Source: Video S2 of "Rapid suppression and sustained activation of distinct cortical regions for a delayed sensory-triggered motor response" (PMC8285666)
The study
The authors train head-restrained mice to report a brief whisker deflection by licking after a 1-s delay, and compare cortical activity before (novice) and after (expert) whisker training using wide-field imaging, electrophysiology and optogenetics.

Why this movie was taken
It is part of the wide-field mapping of the left dorsal cortex, here for expert mice in hit trials (whisker stimulus given, lick in the response window). The mice express the red calcium indicator RCaMP in pyramidal neurons, imaged through the intact skull. The movie is an average of 82 sessions from seven mice. Colour shows fluorescence change, ΔF/F0, from −0.5% to +1.5%. Green lines are Allen atlas area borders; "+" is bregma. Single panel, 10 ms per frame, played 2.5 times slower than real time. Printed time is from visual cue onset (0 ms, 200-ms flash); the 10-ms right C2 whisker stimulus is at 1000 ms and the 200-ms auditory cue, opening the 1-s response window, at 2000 ms. The trial period is printed at the top. Scale bar 1 mm.

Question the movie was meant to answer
Where and when does cortical calcium signal change, in either direction, during the trial in trained mice?

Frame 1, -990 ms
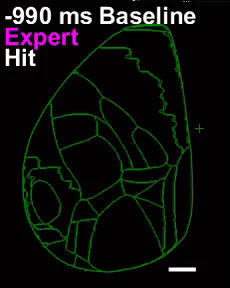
We are looking down on the left dorsal cortex, from frontal motor areas through somatosensory cortex to visual cortex at the back, with retrosplenial cortex along the posterior midline. Pyramidal neurons carry RCaMP, which brightens when spikes and strong depolarization raise cytosolic calcium. Each point pools many cells, probably weighted toward superficial layers and dendrites, and calcium lags and outlasts the spikes.

From other work, input from the right C2 whisker crosses in the brainstem and reaches left barrel cortex through the thalamus. It then spreads to secondary somatosensory cortex and to whisker motor and frontal areas, while tongue and jaw motor regions, including the anterolateral motor area, help plan and drive licking. The trial separates these steps: a visual cue, a brief deflection, a 1-s delay in which the mouse must withhold licking while retaining its decision, then an auditory go cue. Decreases matter too, since they could reflect suppression of premature movement.

At −990 ms, about a second before the visual cue, the cortex shows no regional rise or fall in RCaMP signal. This opening frame is equally flat in every trial type of the study, so it probably marks the reference rather than measured activity. Nor would a flat map mean silence: ΔF/F0 removes resting fluorescence, and spontaneous activity not locked to the trial largely cancels across 82 sessions.

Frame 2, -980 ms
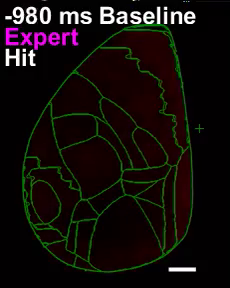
The cortex is still in its baseline state, with no cue or whisker input yet, and before hit trials it starts slightly above its reference level. RCaMP signal is raised very slightly over much of the left hemisphere, most along the midline in medial secondary motor and retrosplenial cortex (a little under 0.1%), and barely at all in visual cortex. The whisker area of barrel cortex does not stand out as a focus.

The step from the flat opening frame is unlikely to be an event in the cortex: it covers the whole hemisphere within 10 ms, the opening frame is flat in every trial type, and before expert misses the second frame is lowered rather than raised. The midline offset itself may be real. It could reflect calcium left from movement or arousal before the trial, residual spontaneous activity, or a blood-volume difference near the large midline vessels. How it evolves over later frames would help decide between a passing offset and a lasting shift in medial cortex.

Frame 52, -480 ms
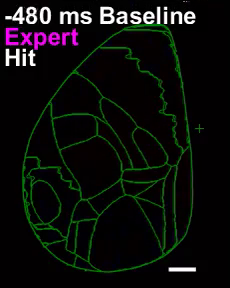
The cortex settles to its reference level and stays there, so these trained mice show no consistent build-up of activity up to about half a second before the visual cue. The slight midline elevation falls by about half within 100 ms and has nearly gone by about −820 ms. It did not persist, which argues against a lasting rise in arousal or anticipation in medial motor and retrosplenial cortex and would suit calcium decaying after earlier movement.

RCaMP signal also dips very faintly in visual cortex and in the mouth somatosensory area with adjoining lateral motor cortex, most clearly near −810 ms, and is almost back by −650 ms. These drifts are tiny and tied to no stimulus, so they probably reflect leftover spontaneous activity or blood-volume changes rather than suppression.

By −480 ms neither barrel cortex nor the frontal licking areas stand out. This near-flat average gives a steady reference for later responses, though individual trials may still fluctuate.

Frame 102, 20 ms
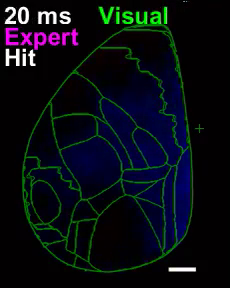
The cortex drifts into a mild, widespread decrease before the visual cue, so the steady reference I described lasts only until about −400 ms. RCaMP signal falls first in retrosplenial cortex along the midline, then by −310 ms across most of the hemisphere. Over the next quarter second it deepens in medial and primary motor cortex and in barrel and limb somatosensory cortex, while visual cortex recovers.

No stimulus drives this slow decline. If trials begin only after a quiet period without licking, the average may catch mice moving less, with calcium from earlier activity decaying. Anticipation, lower arousal or blood-volume changes could also contribute.

At 20 ms, anterolateral frontal cortex has returned to reference or barely above it since −60 ms, as has most of visual cortex, while the midline, barrel and posterior motor areas stay low. The light has only just come on, probably too recently for retinal input to have raised cortical calcium, so this is not yet a visual response.

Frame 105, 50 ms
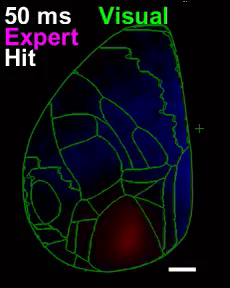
Primary visual cortex is now answering the flash, the first clear stimulus-evoked response of the trial. Its RCaMP signal is still near reference at 30 ms, rises faintly at 40 ms, and by 50 ms forms a clear focus in the posterior, slightly medial part of the area. This delay fits transmission from retina through the visual thalamus, followed by pyramidal cell firing and calcium entry, and argues against light from the cue simply leaking into the camera.

Because visual cortex maps visual space, the focus probably marks the neurons whose receptive fields cover the light source. Weaker signal reaches the bordering higher visual areas, through local connections, direct thalamic input or scattered light; the frames cannot separate these.

Retrosplenial, medial motor and barrel cortex remain mildly low, and the slight anterolateral frontal lift has gone. So far the cue drives a local sensory response, with no sign of recruiting licking areas.

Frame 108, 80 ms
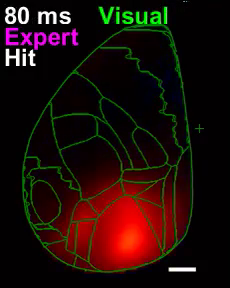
Visual cortex is amplifying its response and recruiting its higher-order neighbours. In primary visual cortex, RCaMP signal climbs steeply while its peak stays at the same posterior-medial site, as expected if the same retinotopic group of pyramidal cells keeps firing and calcium accumulates faster than it is cleared. Recurrent excitation probably adds to thalamic drive.

Signal rises in the lateral, anterior and medial higher visual areas by 60 ms, then reaches posterior retrosplenial cortex by 80 ms. The lateral areas appear to form their own weak maximum, which scattered light from primary visual cortex alone would not produce, so projections from it or from visual thalamus probably activate them. The glow at the posterior edge of barrel cortex is more ambiguous and may be optical blur.

Across motor and somatosensory cortex the earlier decrease fades almost to reference, leaving a trace in medial motor cortex. This could be weak, broad excitation or arousal from the cue; there is still no strong focus in licking areas.

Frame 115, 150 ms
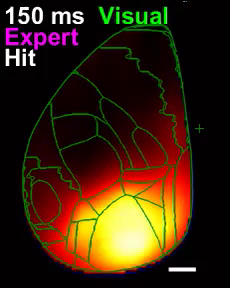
Visual cortex is now driven across almost its full extent while the light stays on. In primary visual cortex, RCaMP signal climbs steadily to near the top of the +1.5% scale, still peaking at the same posterior-medial site. The response also strengthens toward the area's anterior tip, probably through horizontal connections and thalamic input from scattered light, with calcium summing over successive spikes.

Higher visual areas on both sides follow at lower amplitude. Activity also reaches forward along the midline: retrosplenial cortex brightens strongly, then from about 90 ms posterior medial motor cortex near bregma rises, replacing its earlier decrease. Barrel cortex, at a comparable distance, stays near reference except along its posterior edge, so optical blur alone cannot explain this medial route. In other work, visual, retrosplenial and medial frontal cortex are interconnected, and such pathways could serve orienting or alerting.

Anterolateral frontal cortex rises only faintly, with no focus suggesting licking preparation.

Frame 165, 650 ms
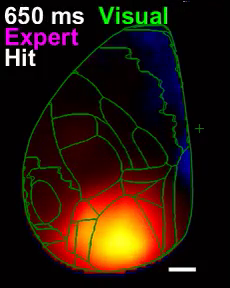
Visual cortex passes its peak and recovers slowly in two stages, while midline cortex shuts off quickly and then falls below reference. RCaMP signal in primary visual cortex exceeds the top of the scale at 230 and 320 ms, after the light ends at 200 ms, as expected from lagging calcium and perhaps an offset response. It falls to about +1.2% by 450–480 ms, then rebounds to about +1.4% near 540–570 ms before declining again. Because a rebound needs renewed calcium entry, and because retrosplenial cortex loses its signal much faster, slow indicator decay alone does not explain this tail; continued recurrent, thalamic or feedback activity probably contributes.

The medial visual-to-frontal activation is therefore transient. Anterior retrosplenial cortex is below reference by 450–480 ms, and a decrease expands through medial secondary motor cortex by 650 ms. This could mean inhibition or reduced movement after the cue, though blood-volume increases can also lower fluorescence. Barrel cortex and the nose area in front of it stay slightly raised, without a focus, before any whisker input; mouth cortex is close to reference.

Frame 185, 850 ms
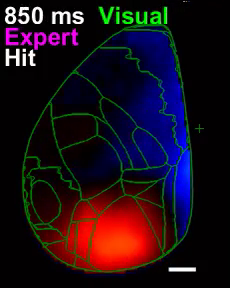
The cortex in front of the visual areas now moves into a broad decrease, just before the whisker input is due, while visual cortex continues to recover. RCaMP signal in primary visual cortex falls steadily without moving its peak, as expected when residual firing wanes and calcium is cleared.

The decrease deepens most in anterior retrosplenial cortex and extends backward along the midline. It also spreads laterally from medial into primary motor cortex and limb somatosensory cortex, reaching posteromedial barrel cortex by 850 ms. The nose area stays slightly above reference and mouth cortex lies close to it, so the shift is graded rather than uniform.

This decline is not a product of whisker training, because novice mice show a similar one at the same stage. Both groups had already learned that a visual cue precedes a go cue, so quiet waiting, with less motor and self-generated sensory activity, is possible. It is absent before expert misses, where these areas stay raised, so it varies with the animal's state. Active inhibition, waning arousal or a delayed blood-volume increase could also contribute; calcium imaging alone cannot separate them. Barrel cortex will therefore probably meet the deflection from slightly below reference.

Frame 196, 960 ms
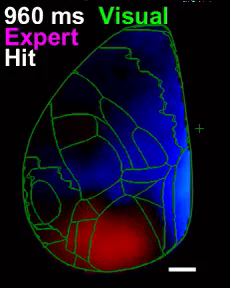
The posterior cortex is losing signal as a whole, so the decrease now reaches the territory that will receive the whisker input 40 ms later. RCaMP signal in primary visual cortex falls steadily with its peak in place, as residual firing wanes and calcium is cleared.

Retrosplenial cortex drops further and its decrease widens laterally. Most of barrel cortex goes below reference, most clearly in its posterior half, while the association areas between it and visual cortex cross from raised to lowered by 940–960 ms. Fading visual signal, including its optical blur, may partly unmask an underlying decrease there, but retrosplenial and barrel cortex fall in their own right. Frontal motor cortex changes much less, and the nose area stays slightly above reference.

This strengthens the expectation that barrel cortex starts from a lowered level. Quiet waiting, inhibition or a delayed blood-volume rise remain possible causes. No licking area shows an anticipatory rise.

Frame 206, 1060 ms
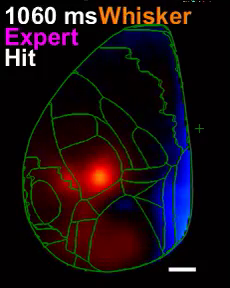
Barrel cortex now receives the whisker input, and the response spreads to a second somatosensory area within tens of milliseconds. At 1010 ms barrel cortex is still below reference, confirming the lowered starting level. By 1030 ms RCaMP signal rises at one posterior site, probably the C2 column, and it climbs steeply through 1060 ms without moving its peak. This suits fast brainstem-to-thalamus relay, then local recurrent excitation, with calcium summing over spikes. Spread into surrounding barrel cortex probably combines horizontal connections with optical blur.

Secondary somatosensory cortex lights up laterally, faintly at 1030–1040 ms and as a separate maximum by 1060 ms, so blur alone cannot explain it; barrel cortex projections or direct thalamic input could.

The decrease in motor and limb somatosensory cortex lifts almost to reference from 1030 ms, with at most a trace above it at the primary–secondary motor border, perhaps early whisker motor recruitment. Retrosplenial cortex stays low. The anterior tip of visual cortex has already slipped below reference at about 1000 ms, before any whisker response, and this decrease partly lifts by 1060 ms. Anterolateral licking cortex shows no focus yet.

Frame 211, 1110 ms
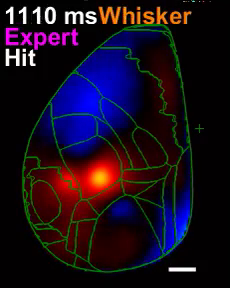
Tongue, jaw and face cortex now shuts down while the whisker response continues. RCaMP signal begins to fall in mouth somatosensory cortex and adjoining lateral motor cortex at about 1070–1080 ms. It then drops faster through 1110 ms, spreading into the nose area and anterior barrel cortex. This onset, some 70 ms after the deflection, is too quick for a typical blood-volume response, so reduced firing is likelier, perhaps through local inhibitory neurons or withdrawn thalamic or cortical drive. Mice pausing ongoing mouth or face movements would also remove sensory feedback. Either could help trained mice withhold an early lick, though the map cannot show cause.

Barrel cortex climbs until about 1080–1090 ms, then nearly levels off with its peak fixed; secondary somatosensory cortex stays active. Medial motor cortex rises faintly above reference from 1080 ms, and the retrosplenial decrease retreats backward, so excitation reaches medial frontal cortex as lateral orofacial cortex is suppressed. Visual cortex keeps fading.

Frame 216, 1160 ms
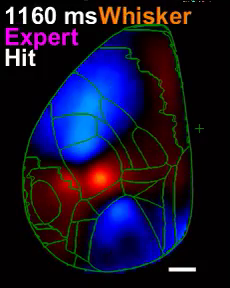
Decreases now dominate around a fading whisker response, and most of visual cortex joins them. In orofacial cortex the RCaMP decrease deepens steadily, and its trough extends backward from the mouth area into the nose area and anterior barrel cortex, beside still-active C2 territory. Lateral inhibition could contribute there, but the spread across mouth and lateral motor cortex suggests a wider loss of drive, or less face movement.

Barrel cortex peaks and declines from about 1120 ms, with its focus fixed; secondary somatosensory cortex dims more gently. Brief thalamic input, inhibition and calcium clearance would all produce this.

Visual cortex resumes the fall that had slowed around the deflection, spreading below reference from its anterior tip, which was already low, to almost the whole area by 1160 ms. The old cue focus stays nearest reference. Because the descent began before the whisker input and returns to about its earlier rate, much of it could be the tail of the cue response, including a delayed blood-volume rise. Cross-modal inhibition may add to it: in other work, whisker stimulation suppresses visual responses, most strongly in anterior visual cortex (PMC11003985).

Medial secondary motor cortex strengthens slightly, and anterior retrosplenial cortex turns faintly positive. Selective medial recruitment therefore outlasts the sensory peak, perhaps carrying whisker information toward the later decision.

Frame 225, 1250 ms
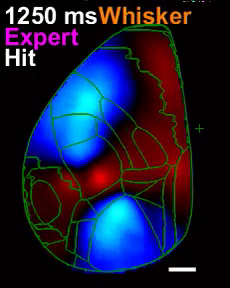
The cortex is settling into a divided delay state: medial frontal and midline areas gain activity while orofacial and visual cortex are held down. RCaMP signal strengthens in medial secondary motor cortex, spreads over limb somatosensory cortex and moves backward along retrosplenial cortex. Barrel cortex and secondary somatosensory cortex keep fading, so this medial rise is not just whisker calcium lingering; it could carry the decision or movement plan, or reflect whisking and body movement.

Orofacial suppression deepens until about 1210–1220 ms, then levels off, strongest in medial mouth cortex about half a millimetre behind its border with lateral motor cortex. Its medial edge retreats as motor excitation widens. A sustained loss of drive would suit withholding the lick.

Visual cortex keeps falling through 1250 ms, deepest at its anterior tip and lateral flank and shallower toward its posterior and medial sides, around the old cue focus. The cause is open. Novice mice show a visual decrease with a similar anterior emphasis, so it does not depend on whisker training, and a delayed blood-volume rise after the strong cue response is a good candidate. Inhibition from barrel cortex, which in other work acts mainly on anterior visual cortex (PMC11003985), could deepen the tip.

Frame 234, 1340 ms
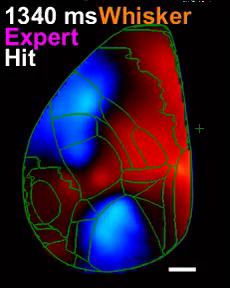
Medial cortex is now gaining activity faster, consistent with a movement plan or body movement building in the delay. RCaMP signal rises gently until about 1290 ms, then steeply through medial secondary motor, posterior primary motor and limb somatosensory cortex, with its maximum in anterior retrosplenial cortex about 1.5 mm behind bregma. The rise also includes anterior secondary motor cortex, roughly where the anterolateral motor area lies, so licking preparation may be starting there. Strong limb and midline recruitment is not specific to licking, however, and could reflect posture, whisking or arousal.

Orofacial suppression eases from about 1290 ms, and its medial edge retreats, but its trough stays in medial mouth cortex. Visual cortex stops falling by about 1290 ms and starts to recover, first in its medial higher areas. This shared upward shift suggests a broad change in state, but it is not uniform: the C2 focus keeps fading and orofacial cortex stays well below reference, as expected if the lick is still withheld.

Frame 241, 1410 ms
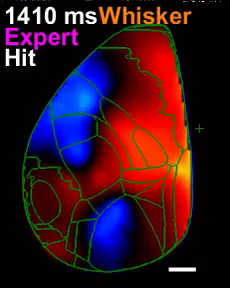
Medial cortex keeps building activity through the delay, while the suppressed areas recover at different rates. RCaMP signal rises steadily in secondary motor, posterior primary motor and limb somatosensory cortex, and most in anterior retrosplenial cortex. Anterior secondary motor cortex also strengthens around the expected anterolateral motor area, as licking preparation would predict, but whisking, posture or arousal could drive the wider pattern.

Visual cortex recovers quickly, shrinking from its medial and posterior side toward a shallow anterolateral trough. In novice hits, which lack this medial rise, visual cortex does not recover at this stage. The broad excitation is therefore more likely to be offsetting the visual decrease than the decrease to be ending by itself; a blood-volume change could add to either.

Orofacial cortex recovers more slowly and stays well below reference, its trough still in medial mouth cortex, suggesting that licking is still withheld. The C2 focus no longer fades clearly but blends into the rise around it, so this is probably not renewed whisker input.

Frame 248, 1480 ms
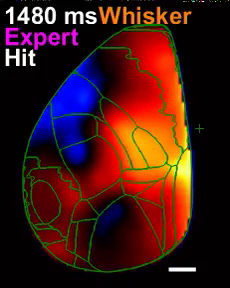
The cortex commits further to the medial delay pattern. Limb somatosensory cortex now forms its own strong maximum, with adjoining posterior motor cortex, beside the one in midline retrosplenial cortex, where RCaMP signal nears the top of the scale. The steady climb suggests continuing spiking rather than leftover whisker calcium. Limb and trunk involvement probably reflects posture, body movement or its sensory feedback, as well as any plan. Anterior secondary motor cortex rises more modestly, with a weak local maximum near the expected anterolateral motor area, which would fit licking preparation building alongside.

Visual cortex almost completes its recovery: its posterior and medial parts cross above reference, leaving a faint anterolateral trough. A broad excitatory or arousal-related input could be overriding the earlier inhibition.

Orofacial cortex recovers more slowly, from its medial edge, and mouth and anterolateral barrel cortex stay clearly low. Its suppression thus outlasts the visual one, consistent with a lick still withheld, about half a second before the go cue.

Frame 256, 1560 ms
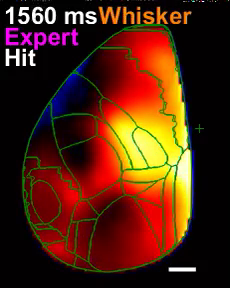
Orofacial suppression is now releasing well before the go cue, while limb and midline cortex become much more active. RCaMP signal in the nose area and anterolateral barrel cortex climbs to about reference by 1560 ms. Mouth somatosensory cortex follows from its medial side, leaving a shallow decrease along its lateral edge and the adjoining lateral motor cortex. Inhibition may be wearing off, or preparatory face movements or a broad excitatory input may be offsetting it. Release some 440 ms before licking is allowed weakens my link between this decrease and withholding the lick: it need not last through the delay.

Limb somatosensory and adjoining posterior motor cortex rise steeply toward the top of the scale, which anterior retrosplenial cortex reaches. Anterior secondary motor cortex gains much less, so posture, body movement and its feedback probably contribute more to this surge than licking preparation alone. Visual cortex loses its last trough by about 1520 ms, consistent with a shared upward drive or arousal.

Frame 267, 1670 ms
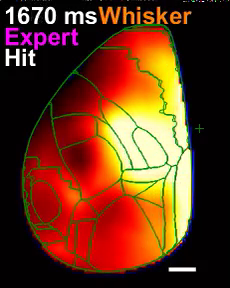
The whole left hemisphere is now being driven upward, and the last orofacial suppression ends more than 300 ms before the go cue. The RCaMP decrease in lateral motor and mouth cortex shrinks to the lateral edge and is gone by about 1650 ms. This further weakens its link to withholding the lick, and anterolateral barrel cortex stays lowest, near reference.

Limb somatosensory, posterior motor and retrosplenial cortex climb to the top of the scale by about 1630 ms and broaden, so their true peak is hidden. Visual cortex rises too, from its medial side, without any visual stimulus. Such breadth suggests body movement and its feedback, or arousal, on top of any plan.

Anterior secondary motor cortex strengthens more modestly, and its weak local maximum near the expected anterolateral motor area merges into the rising strip along the midline. Licking preparation could be included in this rise but no longer stands apart from it. A small focus also grows in dorsal auditory cortex bordering secondary somatosensory cortex. It precedes the auditory cue, so anticipation or movement-related input is possible.

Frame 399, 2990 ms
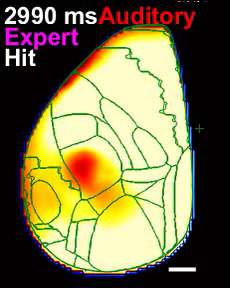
The cortex passes from preparation into execution, and licking and its consequences now engage nearly the whole hemisphere. The climb starts before the go cue: by 1890 ms RCaMP signal is at the top of the scale in much of medial and anterior motor cortex, including around the expected anterolateral motor area, consistent with a growing lick plan plus body movement or arousal.

Auditory cortex answers the go cue itself. Its signal is still well below the ceiling, and from about 2020–2040 ms it climbs roughly five times faster than before, while lateral barrel cortex keeps its pace. A similar auditory focus appears when expert mice miss, so it does not require the lick. Lateral motor cortex steepens only from about 2080–2100 ms, as licking would be starting. Orofacial cortex, earlier the most suppressed, also reaches the top, and by 2330 ms almost every area has. Tongue and jaw commands, touch feedback, reward and arousal probably combine, and the ceiling hides the true peaks.

Lateral barrel cortex is last to fill and first to fall, clearly lower by 2770 ms. By 2990 ms the decline reaches auditory, secondary somatosensory and posterior barrel cortex and the anterior tip of visual cortex, while mouth, limb, most motor and retrosplenial cortex stay at the ceiling, as continued licking would predict. Slow calcium clearance and blood-volume changes may shape this late phase.

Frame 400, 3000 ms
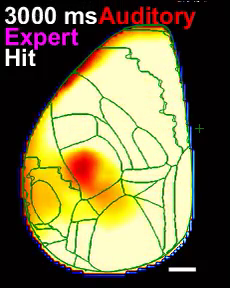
The cortex holds its late licking-related state as the response window closes, and 10 ms brings no clear change in any area. RCaMP signal stays at the top of the scale in mouth and limb somatosensory cortex, most motor cortex, retrosplenial cortex and most of visual cortex. That would suit continuing licking, reward and arousal, but slow calcium clearance could hold signal up after firing has dropped, and the ceiling would hide a modest fall.

Lateral barrel cortex remains the low point, at about 0.6%, with a partial decrease to about 1% in posterior barrel and secondary somatosensory cortex, auditory cortex and the anterior tip of visual cortex. Even there the signal is still above reference, so this is a weaker or faster-fading activation, not suppression like that of orofacial cortex early in the delay. Whisker-related drive probably contributes less than orofacial and body signals at this stage, although regional blood-volume changes could also shape the pattern.

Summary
Cortex turns a brief whisker input into a delayed lick through a sequence of local excitation, selective decreases and finally global activation. From 40–50 ms, the flash drives primary visual cortex, then higher visual, retrosplenial and posterior medial motor cortex; the midline response ends quickly, while visual cortex rebounds near 540–570 ms. Before the deflection, retrosplenial, medial motor and then barrel cortex fall below reference. At 1030 ms the probable C2 column responds, with secondary somatosensory cortex faint at 1030–1040 ms and a separate maximum by 1060 ms, consistent with thalamic relay and corticocortical spread. From 1070–1080 ms orofacial cortex drops, while medial secondary motor cortex rises. Visual cortex, falling since the cue response, undershoots at its anterior tip from about 1000 ms and almost throughout by 1160 ms. During the delay, medial motor, limb and retrosplenial cortex climb, probably combining a lick plan with body movement and arousal; preparatory movements are known to be prominent in expert mice in this task (PMC9187120). The visual decrease ends by about 1520 ms and the orofacial one by 1650 ms. Auditory cortex responds to the go cue from about 2020–2040 ms, and by 2330 ms almost all areas reach the scale ceiling, as commands, feedback, reward and arousal would together predict. Lateral barrel cortex is lowest at 3000 ms.

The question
The movie answers where and when signal changes clearly up to about 1600 ms, and only partly afterwards. Increases begin in visual cortex (40–50 ms, beyond the scale at 230–320 ms), barrel and secondary somatosensory cortex (1030–1110 ms), medial frontal cortex (from 1080 ms), limb and retrosplenial cortex (from about 1110 ms, steep from 1290 ms), auditory cortex after the go cue, and almost everywhere with licking. Decreases appear along the midline and in barrel cortex before the whisker stimulus (from about 450 and 850 ms), in orofacial cortex (1070–1650 ms) and in visual cortex (tip from about 1000 ms, most of it 1160–1520 ms). The 1160 and 1410 ms frames show both directions best. Saturation hides late peaks. In the study's companion movies, the orofacial decrease near 1210–1250 ms is about −0.3% in expert hits but −0.1% or less in novice trials and expert misses, and the steep delay rise appears only in expert hits, so both accompany trained, successful performance. The movies cannot show causality or separate movement and blood volume.

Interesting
1. Orofacial suppression begins about 70 ms after the deflection but ends some 350 ms before the go cue. It may cancel an immediate lick rather than hold the lick back throughout the delay. Spike recordings in the same task support a real drop: regular- and fast-spiking neurons of tongue–jaw motor cortex both fire less after the whisker stimulus in expert mice (PMC9187120). I am confident of the timing, not of the function. Comparing spike duration with jaw video, and briefly activating this region early or late in the delay, would test it.

2. Visual cortex undershoots during the delay, but its fall starts before the whisker input and also occurs in novice mice, where it lasts until the go cue. Blood volume is a serious candidate, because visual stimuli also lower the fluorescence of activity-independent GFP in visual cortex (PMC12119086). Barrel-driven inhibition of anterior visual cortex (PMC11003985) may add to it. Omitting the visual cue or the whisker stimulus, imaging a calcium-insensitive red fluorophore and recording spikes would separate these.

3. Barrel cortex enters the deflection below reference in hits. Novice mice show the same, so it is not whisker learning, while expert misses start from a raised level. A quiet state before the stimulus might favour detection; this is a guess. Varying the cue-to-whisker interval, while tracking whisking and arousal, would test whether the decrease follows expectation, movement or blood volume.

